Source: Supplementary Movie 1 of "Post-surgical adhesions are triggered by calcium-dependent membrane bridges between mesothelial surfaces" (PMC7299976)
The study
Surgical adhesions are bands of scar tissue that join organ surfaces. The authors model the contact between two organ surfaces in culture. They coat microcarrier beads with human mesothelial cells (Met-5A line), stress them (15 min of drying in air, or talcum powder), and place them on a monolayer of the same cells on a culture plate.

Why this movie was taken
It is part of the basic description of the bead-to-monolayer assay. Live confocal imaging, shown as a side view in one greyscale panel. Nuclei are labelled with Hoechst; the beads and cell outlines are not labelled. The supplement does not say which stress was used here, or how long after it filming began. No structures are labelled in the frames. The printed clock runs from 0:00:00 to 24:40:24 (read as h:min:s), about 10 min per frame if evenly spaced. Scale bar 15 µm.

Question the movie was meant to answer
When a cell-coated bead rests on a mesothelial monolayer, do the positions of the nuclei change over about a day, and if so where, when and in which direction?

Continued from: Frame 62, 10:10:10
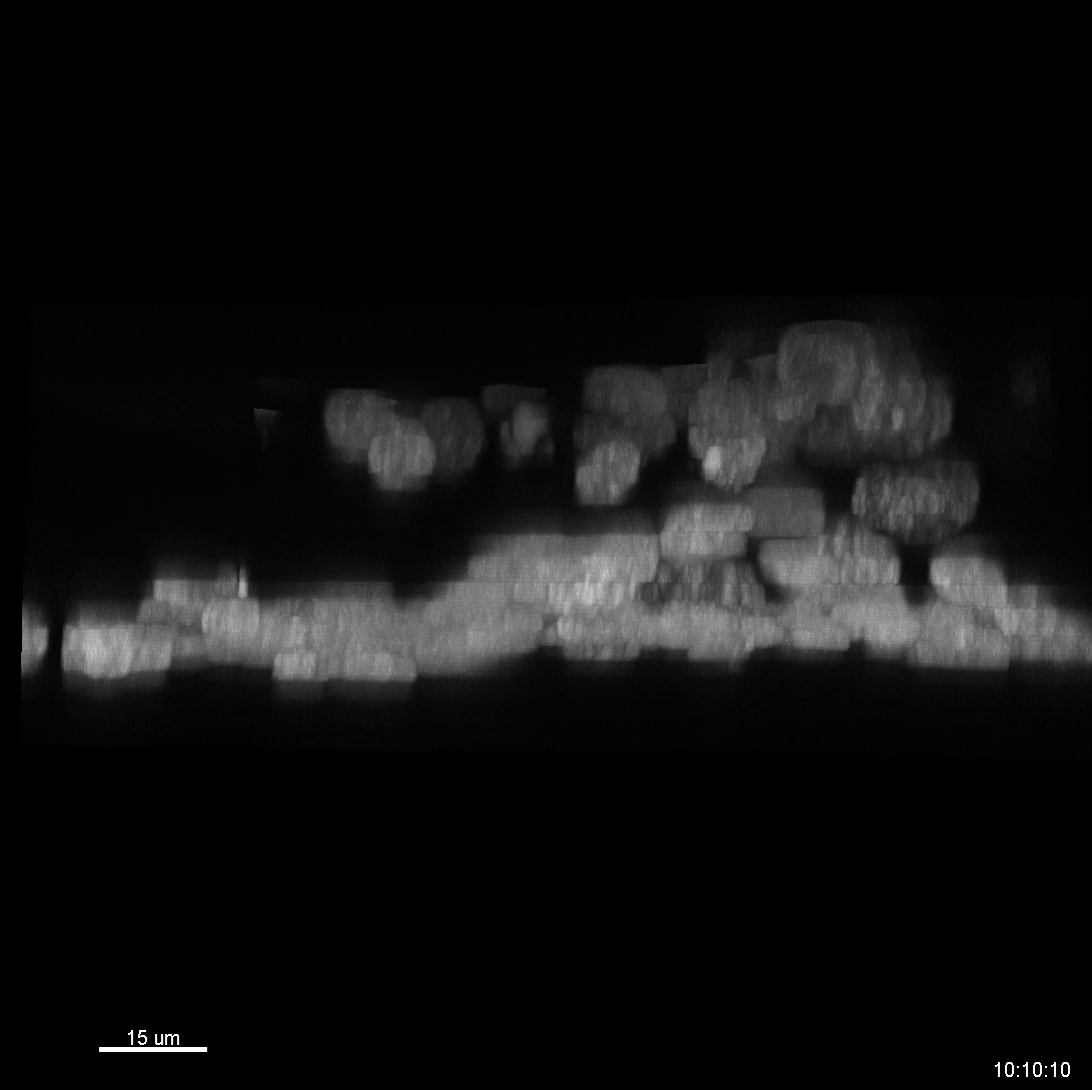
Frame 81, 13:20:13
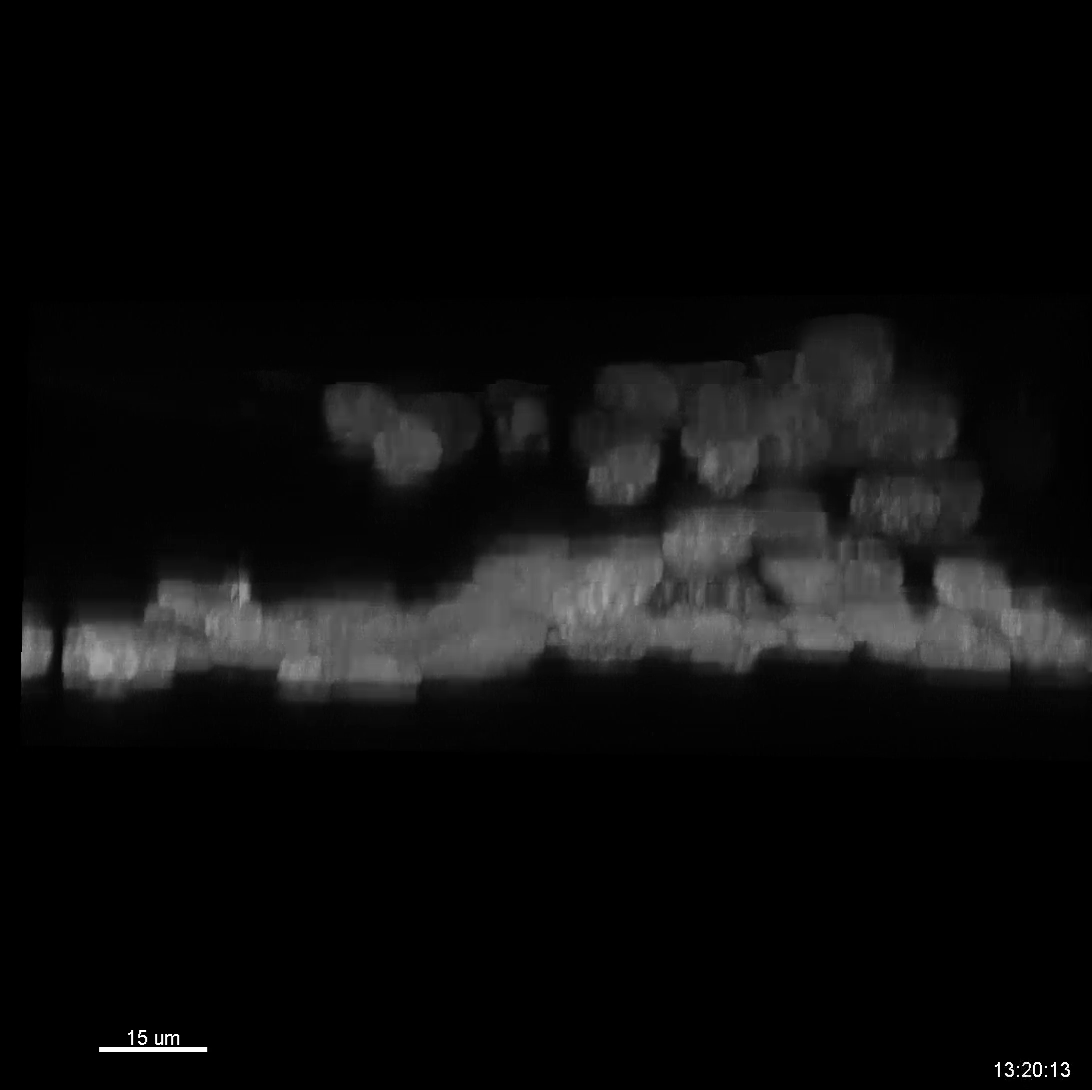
The system has settled: the plate cells stay stacked and the bead cells stay apart from them over most of the contact, with no nucleus visibly crossing in three hours. The mound keeps its height above the plate and its layering, which now looks like a stable stack rather than ongoing climbing, perhaps held by cell-cell adhesion or matrix that Hoechst cannot show. On the opposite flank the smooth nucleus stays raised beside its speckled neighbour, so its earlier shift was lasting, though its origin remains unknown.

Bead nuclei only drift, some moving sideways by about 2 µm, consistent with slight bead movement or slow crawling. The broad speckled nucleus hanging above the flank now shows a fainter outline at its outer side, so it is probably two overlapping nuclei.

The bright spot in a central bead nucleus fades more than the nucleus around it, which fits chromatin breakdown, though general dimming and blur limit this reading. Far from the contact, one plate nucleus keeps the bright centre it already had at the start of the interval, so nothing there points to new condensation.

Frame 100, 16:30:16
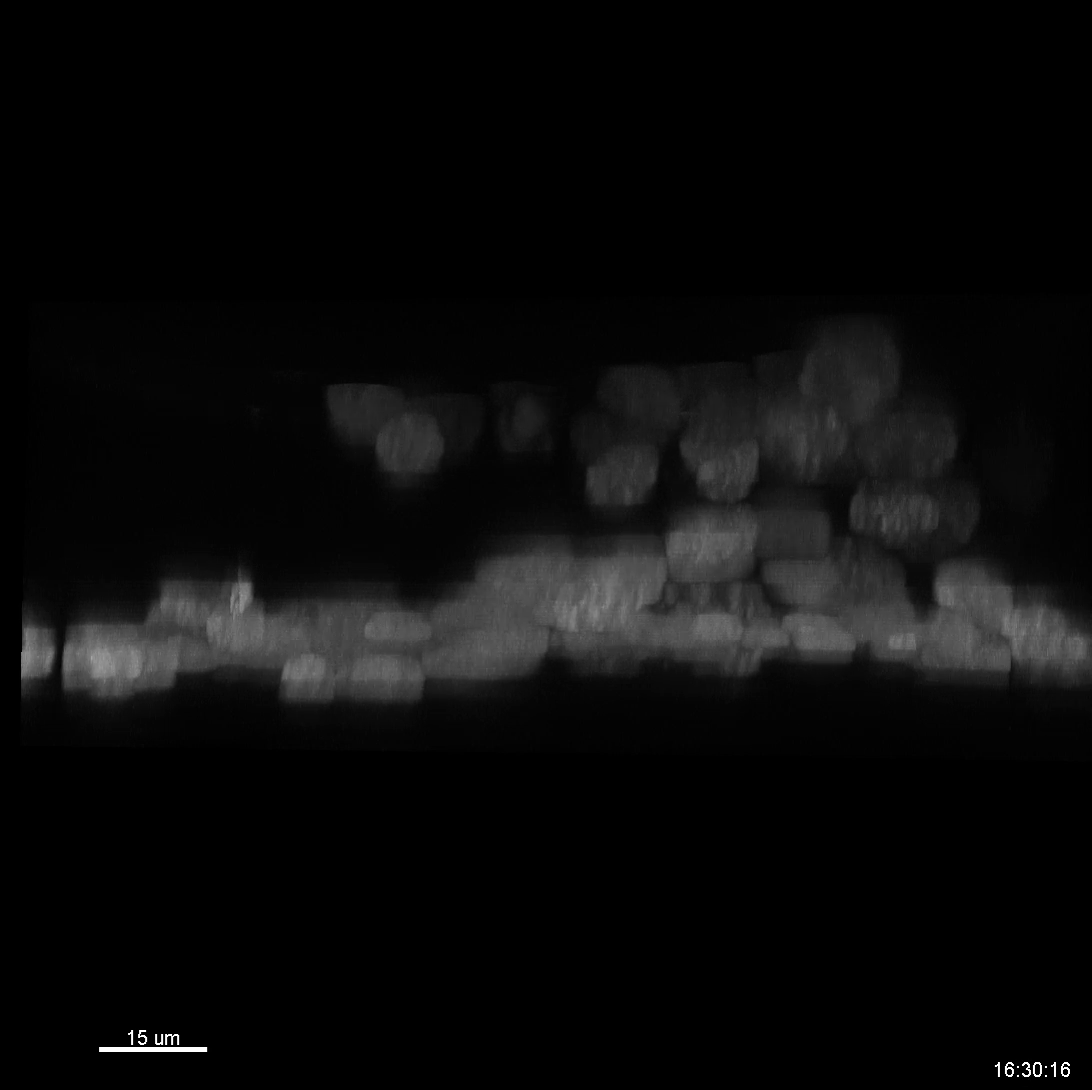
The system holds its new arrangement: the plate cells remain stacked and the bead cells stay above them, with no nucleus visibly crossing. The mound's layers keep their order as staining dims, which strengthens the idea of a stable multilayer, although Hoechst cannot show whether junctions or matrix hold it together. Most nuclei shift by no more than about 1-2 µm and in no shared direction beyond a slight sinking of the whole field, consistent with drift and small adjustments in shape or packing. The lowest central bead nucleus still hangs about 4-5 µm above the mound, so cytoplasm could span the gap unseen.

Sharper outlines resolve the hanging speckled nucleus and a larger, fainter partner, supporting two overlapping nuclei. Away from the mound, a smooth, nucleus-sized oval stands out in the plate because the nuclei overlapping it fade faster than it does; it does not itself brighten, so this is no sign of condensation.

From about 15:30, a compact body, about 4 by 3 µm, becomes distinct at the mound's base on the opposite flank. It too dims steadily and is exposed by faster fading around it, so it was probably there already. It may be part of an ordinary plate nucleus, although condensed chromatin or debris is possible.

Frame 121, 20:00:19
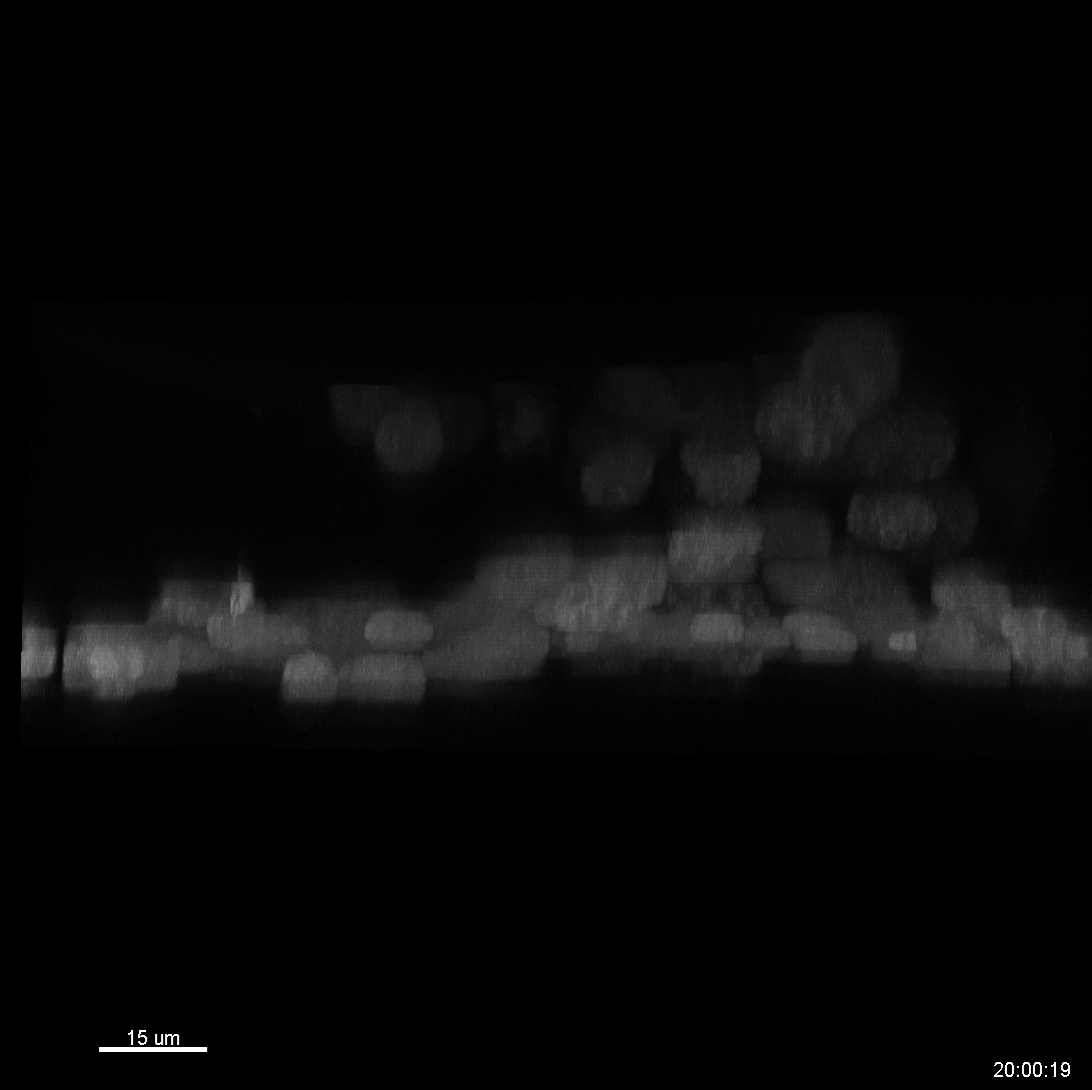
The stacked arrangement persists for another three and a half hours: plate cells stay layered in the mound, bead cells stay above it, and no nucleus visibly crosses. Most nuclei hold position to within about 1 µm, so the early climbing and pulling apart has given way to a lasting arrangement. Cell-cell adhesion or new matrix probably holds it, though neither is visible here. The lowest central bead nucleus stays about 4 µm above the mound, so cytoplasmic contact remains possible there but unproven.

The clearest shift is small: a speckled nucleus higher on the bead sits up to about 2 µm higher and looks fuller at 20:00 than at 18:00, while its neighbours barely move. Local reshaping or crawling would fit better than bead lift, but the shift is less than the roughly 3 µm steps visible along the height of the image.

Bead nuclei and the raised smooth nucleus on the flank dim more than the basal plate nuclei, so the latter's outline merges with its neighbour; bleaching plus depth could explain this without nuclear loss. The compact body at the mound's base neither moves nor fragments, fitting part of an intact plate nucleus, a retained pyknotic nucleus or inert debris.

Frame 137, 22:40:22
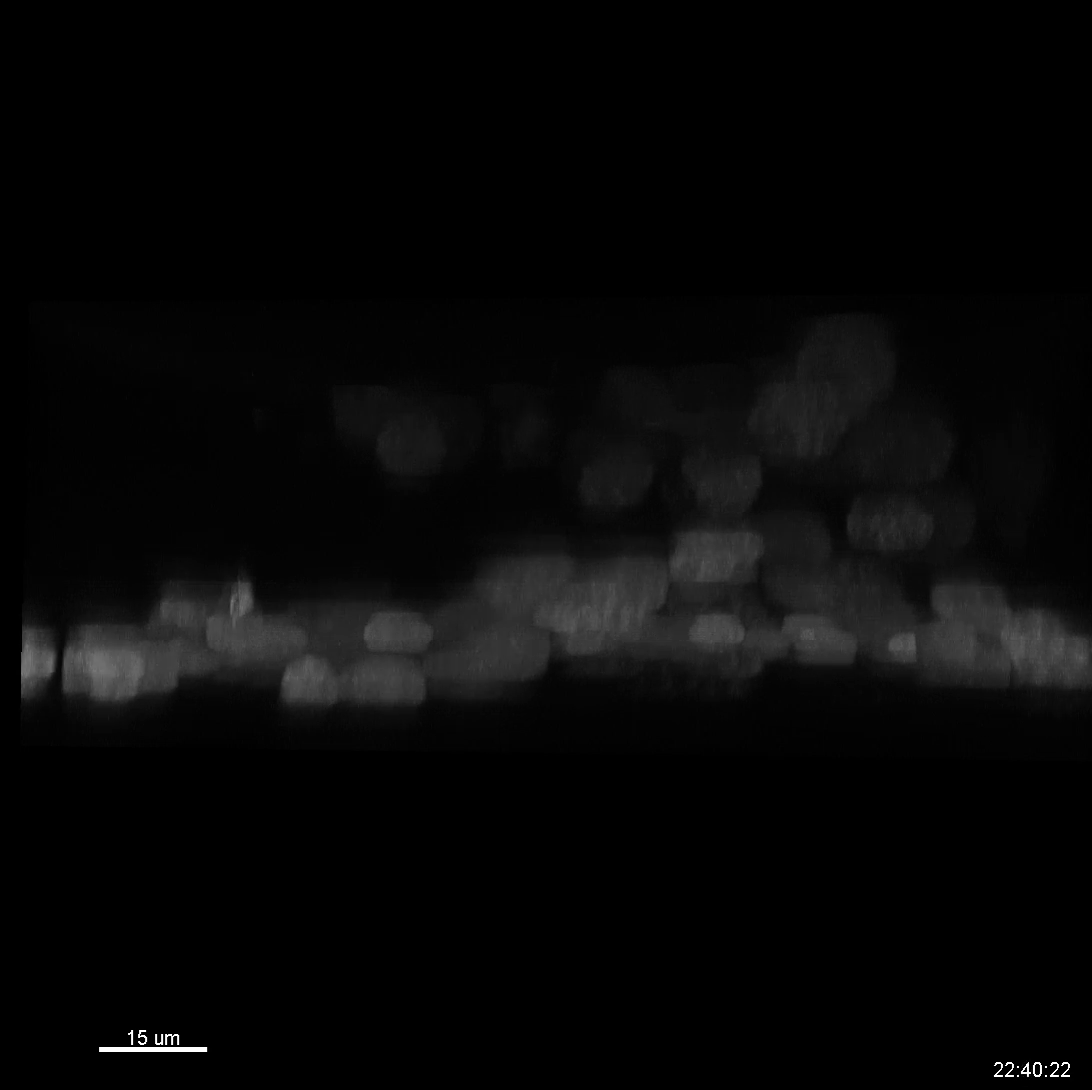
The stacked arrangement holds for nearly another three hours: plate cells stay layered in the mound, bead cells remain above it, and no nucleus visibly crosses. Both tiers settle together by a little under 1 µm, which suggests slight focus or stage drift rather than migration. The speckled bead nucleus that looked higher in the last interval keeps its new height to within that drift, so that was a small local adjustment, not the start of renewed lifting.

The lowest central bead nucleus stays a little over 4 µm from the mound. Haze above the top mound nucleus thins, but the gap itself does not widen, so there is no sign of further separation, and cytoplasm could still span it.

A faint, square patch inside a smooth plate nucleus at the mound's base by 22:40 is a compression effect and not evidence of chromatin condensation. The compact body nearby persists without moving or fragmenting while everything around it dims, which fits a stable nucleus or fragment better than one being cleared.

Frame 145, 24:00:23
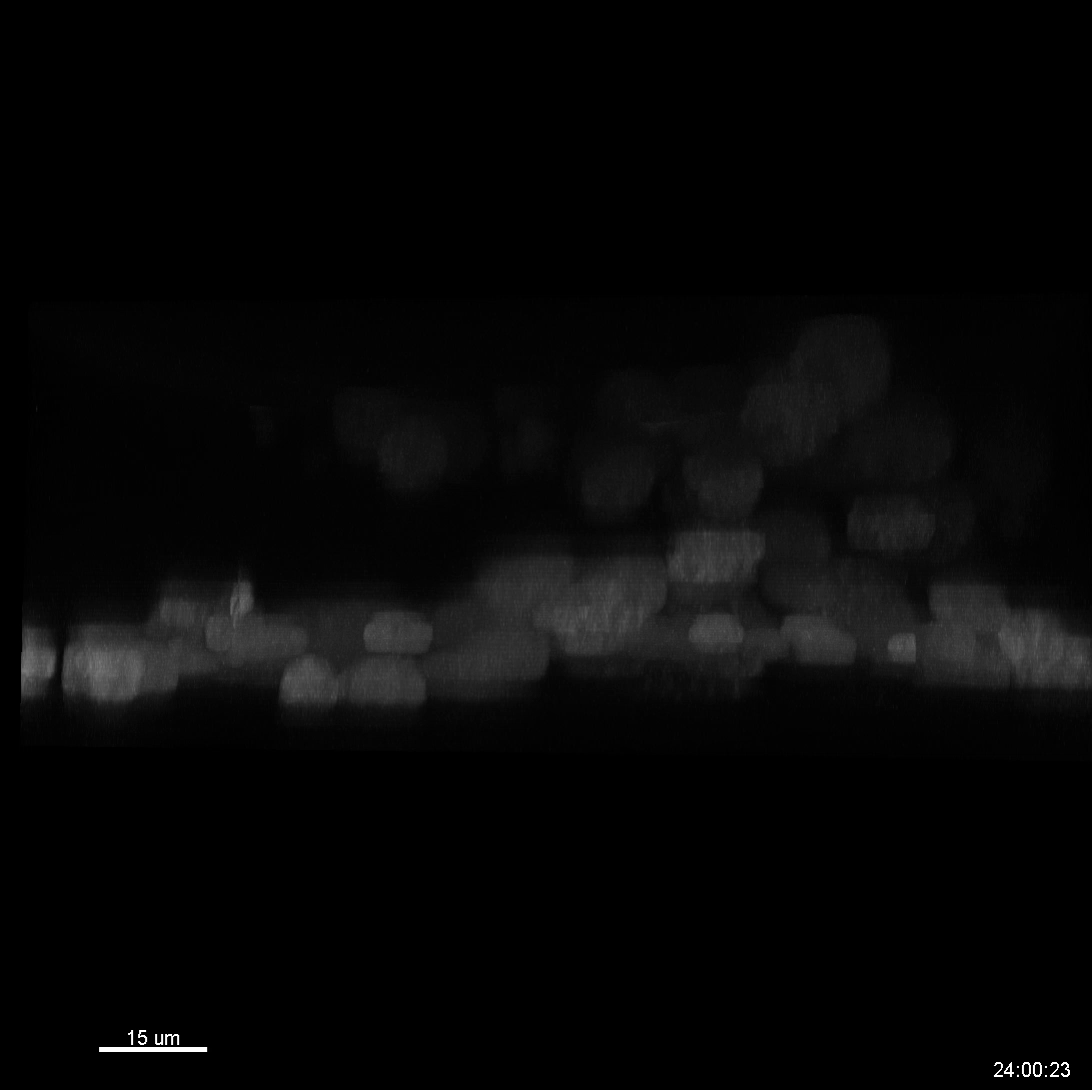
The two cell populations keep the arrangement they reached after the early rearrangement: plate cells remain layered in the mound, bead cells remain above it, and no nucleus visibly crosses. Mound and basal plate nuclei stay within about 0.5 µm of their positions. Several bead nuclei, chiefly the outermost ones, sit up to about 1 µm lower, so the bead or its cell layer may be settling slightly. However, their dim edges make this close to the measurement limit. The lowest central bead nucleus remains nearly 4 µm clear of the mound, and any cytoplasmic bridge would be invisible.

The smooth plate nuclei at the mound's base keep their shape and an even stain, with no sign of condensation or breakup. The compact body beside them persists unchanged, so nothing indicates that it is being cleared. Nearly a day in, stacking on the plate is the lasting change, while transfer between surfaces remains unproven.

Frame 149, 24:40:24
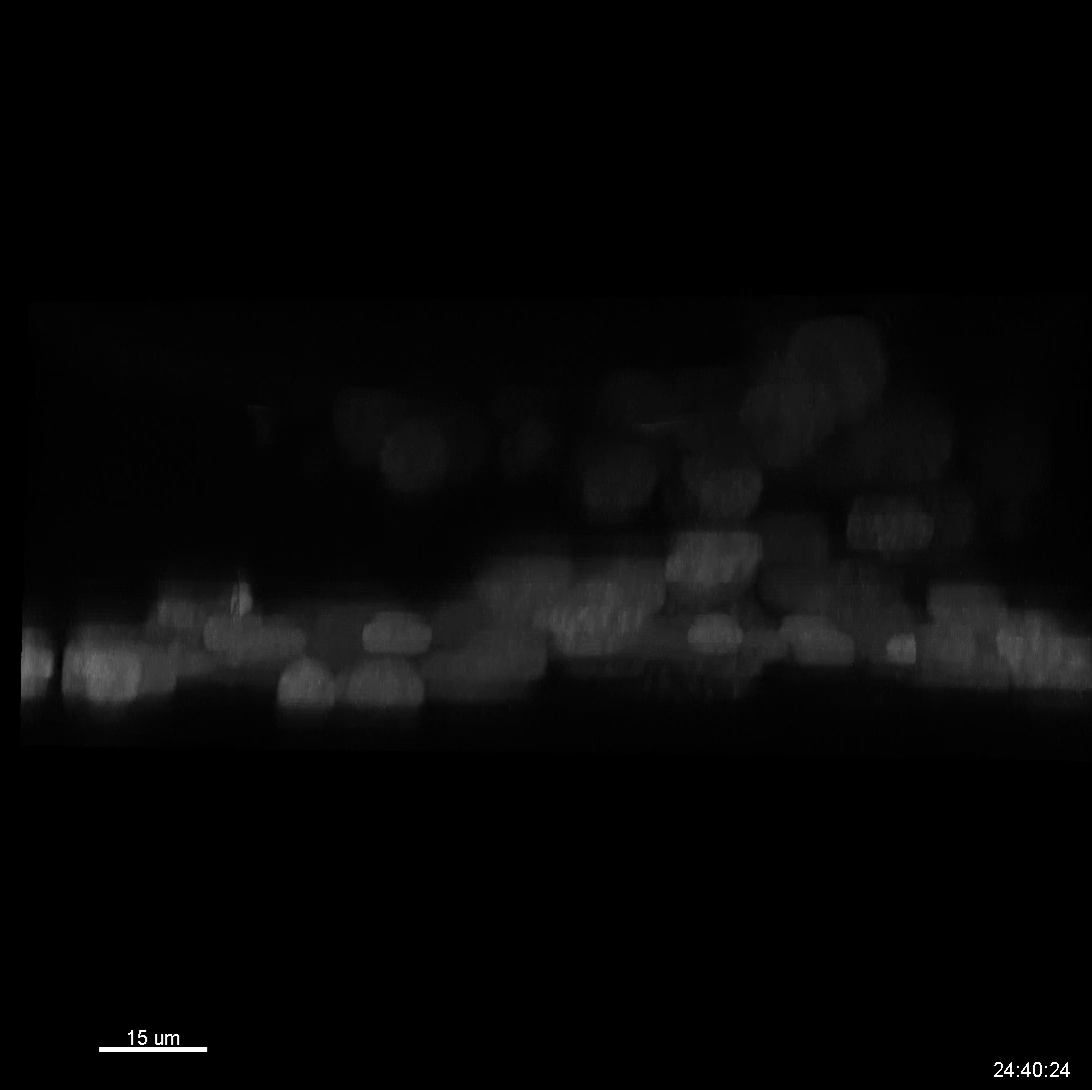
The two cell populations end the day in the arrangement they reached early on. Over these last 40 minutes the plate cells stay layered in the mound and the bead cells stay above it, with no nucleus visibly crossing. Shifts of about 0.5 µm or less are too small to count as migration. Two overlapping bead nuclei keep their places, and the compact body at the mound's base remains, still without change.

Over the whole movie, nuclei moved mainly near the contact in roughly the first nine hours. Several plate nuclei rose toward the bead, while much of the bead tier withdrew upward. The slow sinking of plate and mound together by about 2-3 µm after 10:00 is drift, not collapse of the stack. Contact may have prompted the plate cells to climb and restack, later stabilised by adhesion or matrix, but neither is labelled and there is no bead-free comparison. Some plate nuclei also lie at two heights away from the bead, so crowding or depth seen as height may contribute to the layering. Nuclei alone cannot exclude cytoplasmic bridges.

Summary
Mesothelium normally forms a single sliding layer. This assay presses two such layers together after injury, with Hoechst nuclei standing in for cells. At 0:00 a flat plate layer lay beneath a largely separate bead tier containing bright, fragmented chromatin, probably from dying cells. Within the first hours, plate nuclei near the contact rose by several micrometres, beyond a 1-2 µm drift shared by the whole plate. By 3:30 a central column of nuclei seemed to join the surfaces while bead nuclei slid outward and upward beside it, as a turning bead could make them do. By 5:00 the bead nuclei were rounder and more separate. Between about 5:40 and 7:00 much of the bead tier lifted, leaving a raised, layered mound on the plate. The opposite flank rearranged at 8:00-8:40. The mound then persisted to 24:40 while plate and mound drifted down together by about 2-3 µm. Adhesion or matrix may hold it together, but neither was labelled. The mound is mostly treated here as plate cells. Because the tiers merged at 3:30, some of its upper nuclei could instead be bead cells left behind.

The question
Partly. Nuclear positions did change, mainly at and beside the contact during the first nine hours. Plate-side nuclei rose toward the bead (0:00 versus 3:30), and the mound top ended roughly 6-9 µm above the original band once drift is allowed for (10:10). Bead nuclei moved both ways, sagging around 5:00, but their net movement was upward and inward. Away from the contact the plate changed little apart from drift. Frames at 10:10, 20:00 and 24:40 show the arrangement lasting, with the lowest central bead nucleus about 4 µm clear of the mound. No nucleus was followed from one surface to the other, so the movie does not establish transfer in either direction. The view is a perspective projection of a thick volume, with height sampled in steps of roughly 3 µm, so movement in depth can pass for climbing and shifts of 1-2 µm are weak evidence. Overlap, bead movement and the lack of an unstressed or bead-free control prevent assigning a cause.

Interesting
1. The mound outlasted close bead contact by over 15 hours. Contact may trigger lasting multilayering, or the bead may leave cells behind. Persistence is fairly certain; cell origin is not. Differently coloured bead and plate cells, plus junction and matrix staining, would test this, with unstressed and bead-free controls.

2. The surfaces seemed joined at 3:30, then mostly separated by 7:00. Early attachments may be weak or be pulled apart by contractile cells, although overlap or passive rolling of the bead could look the same. Confidence is moderate to low. Membrane and actin reporters, bead tracking and myosin inhibition would distinguish these.

3. One plate nucleus at the contact became coarsely clumped and bright from about 2:00, then split abruptly between 4:40 and 4:50 into speckled chromatin higher up and a compact piece at the base. It may have divided within the crowded contact or fragmented as it died. Confidence is low. Histone and caspase reporters over a deeper volume would test it. The compact body that stands out at the mound's base from about 15:30 is not comparable: it never brightens and is only exposed as its surroundings fade.

